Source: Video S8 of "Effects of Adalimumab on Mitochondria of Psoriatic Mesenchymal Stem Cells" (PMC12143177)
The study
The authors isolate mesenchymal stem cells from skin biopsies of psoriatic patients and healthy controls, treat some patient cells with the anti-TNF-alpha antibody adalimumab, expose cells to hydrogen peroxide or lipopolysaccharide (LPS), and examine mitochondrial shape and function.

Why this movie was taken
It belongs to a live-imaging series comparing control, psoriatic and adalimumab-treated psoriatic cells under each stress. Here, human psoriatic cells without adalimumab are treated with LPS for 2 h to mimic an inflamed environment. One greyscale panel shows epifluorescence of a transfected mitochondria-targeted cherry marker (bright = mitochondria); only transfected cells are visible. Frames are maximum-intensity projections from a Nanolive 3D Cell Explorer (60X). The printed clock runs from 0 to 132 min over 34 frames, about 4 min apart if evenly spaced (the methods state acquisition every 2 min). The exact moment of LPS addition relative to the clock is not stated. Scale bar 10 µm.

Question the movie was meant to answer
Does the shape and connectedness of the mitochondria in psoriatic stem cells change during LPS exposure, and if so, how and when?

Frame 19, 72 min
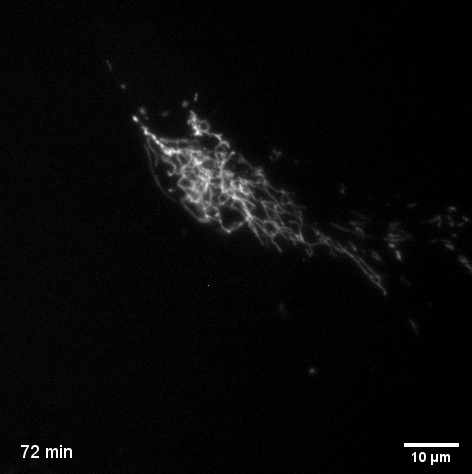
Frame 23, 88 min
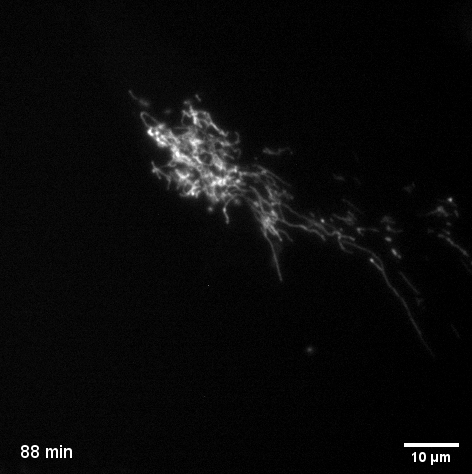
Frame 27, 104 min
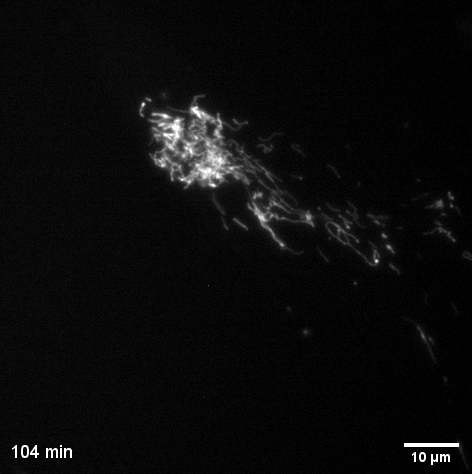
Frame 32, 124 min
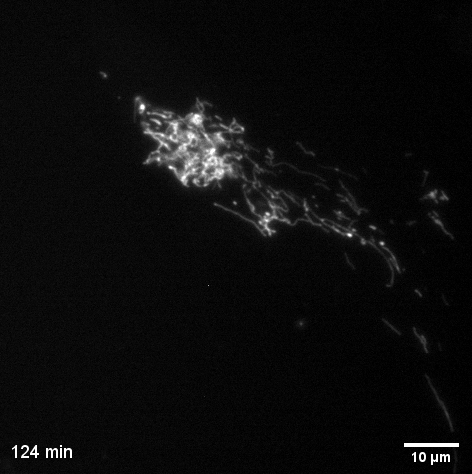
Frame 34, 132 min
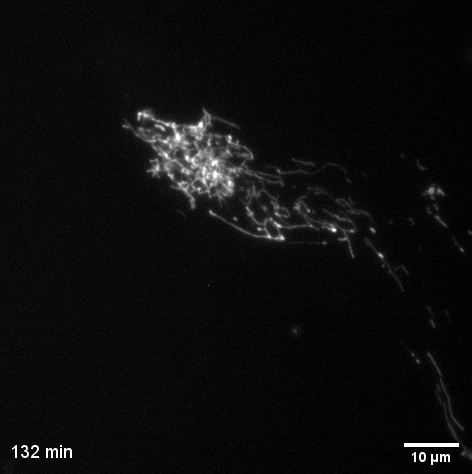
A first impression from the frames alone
A mitochondrial knot stays almost fixed while the network around it is rebuilt, and acts as a repeated launch and docking site. From about 88 to 128 min the convergence point stays within roughly 2-3 µm by eye. Over the same time the dense mass compacts and loosens, and outer tubules extend, break and reform. Successive threads start or end at it: the 88 min tubule, the free thread that docks by 100-104 min, the long straight tubule at 108 min, and the bridge to the mass at 120 and 128 min. The notes treat these as separate events. A shared fixed vertex suggests a local anchor, such as a microtubule bundle end or crossing, an ER or actin contact, or an adhesion, that organises where tubules are pulled out and where they fuse. It drifts rearward only at the end. The anchor is inference; the near-fixed position and convergence are visible.

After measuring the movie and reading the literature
Mitochondrial knot beside a retracting cell tail
In one cell a bright mitochondrial knot stays within about 2 µm for 45 min, and a matched label-free movie suggests it lies where the cell's tail is being pulled in; only one docking and one extension at the knot are clearly seen, so a special launch-and-dock role is not shown.

What could not be tested comes first. There is no z-stack and no membrane, adhesion, microtubule or ER label, the outline of the labelled cell at the knot cannot be traced, and only one cell shows it. Cause and mechanism are inference.

The knot is real. From 84 to 132 min tubules converge behind the dense perinuclear mass at nearly one place: SD 0.8 and 0.65 µm, net 0.37 µm from 88 to 128 min, and at most 2.3 µm from its mean. Drift and repeated frames are excluded. It is the steadiest of 22 intensity peaks, but 41% of them meet the same 2.3 µm limit, and the centroid of the mass is as steady. So 'fixed while everything is rebuilt' is too strong.

The paired holotomography movie shows the same field at the same time. The rear of the labelled cell withdraws, with a bright sphere beside it moving about 33 µm before turning back by about 4 µm at the end. At 74-92 min a strip of cytoplasm thins into a fibre with a bulb. Two of two bulbs followed come within 1.5 µm of the knot, at 92 and 106 min. One of two carries mitochondrial label: at 80 and 84 min bulb 1 reads 16.6 and 20.8 against at most 6.1 at control positions, while bulb 2 shows no excess at 100 min. Bulb 1 also passes about 2.8 µm beyond the knot, and after 108 min nothing distinct is seen there in holotomography.

Of the four events named by the first reader, the 88 min tubule is most likely a withdrawal. The thread of 92-104 min is one docking. The 108 min tubule is one extension, probably of the same thread. The later bridge has no known direction. Junctions are dense at the knot (23% for 11% of length), free ends are not (4%), and a similar site lies 10 µm away. A launch-and-dock hub is not shown.

I think the knot most likely marks the base of a retracting tail (0.5). An anchor (0.25) may add to this: the sphere moved 6.6 µm while the knot stayed, though their steps correlate (0.59). Chance overlap remains possible (0.2).

The paper does not report it (Figure 2; text; Figure 3). The nearest opened paper is PMC7478960, on tubulation hot spots at ER contacts. None of three other epifluorescence movies shows a tail-withdrawal knot by eye, and nothing links it to LPS or psoriasis.

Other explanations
1. Local anchor (adhesion, ER or actin contact, microtubule crossing) as the main cause: 0.25; compatible with the best explanation. For: 1st of 22 peaks for steadiness; sphere moves 6.6 µm while the knot stays. Against: mass centroid equally steady, free ends not enriched, knot and sphere steps correlate (r 0.59), no label.
2. Chance overlap of tubules at different heights: 0.2. For: maximum projection; 41% of peaks equally confined; a second junction-rich site 10 µm away. Against: convergence recurs at one place in 12 frames.
3. Drift, repeated frames or focus: below 0.02.
4. An LPS-specific response: cannot tell; 1 cell, no untreated psoriatic movie, time of LPS addition not stated. It is a question about the trigger, not an alternative to 1-3.

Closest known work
Nearest opened: PMC7478960 (passages). KIF5B-driven dynamic tubulation extends and retracts thin tubules, and ER-mitochondria contacts are hot spots for it. Same: thin tubules at fixed places. Differs: labelled super-resolution; here no ER label, and the 88 min event is most likely a withdrawal. What is left as new: only the association of one knot with a retracting tail, in one cell.
PMC10120322 (opened, passages): retraction fibres adhere through integrins, and damaged mitochondria can be expelled in migrasomes. Same: trailing fibres with swellings that can hold mitochondria. Differs: here the 2 bulbs move inward.
PMC10184899 (opened, passages): network nodes near fission/fusion sites move nearly twice as fast as random nodes, against a steady node being a fusion hub. Differs: stem-cell line, 3D, seconds scale.
PMC10881163 (abstract only): fibroblasts retract a narrow trailing edge abruptly; no mitochondria.
PMC11893792 (abstract only): rhotekin2 tethers mitochondria at dendritic branch sites; an anchor precedent in neurons.

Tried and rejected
Drift, duplicated frames and saturation as causes: rejected. Free-end enrichment at the knot, expected of a launch/docking hub: not found, 4.0% of ends for 10.6% of length, biased low in a bright blob. 'Fixed while everything else moves': rejected as stated. The 88 min tubule as a launch: rejected as the likely reading. Both bulbs carrying mitochondria: failed, 1 of 2. Knot moving independently of the rear: not clean, step correlation 0.59. Expulsion in migrasomes: no sign in the 2 bulbs followed. Cell outline at the knot: could not be traced.

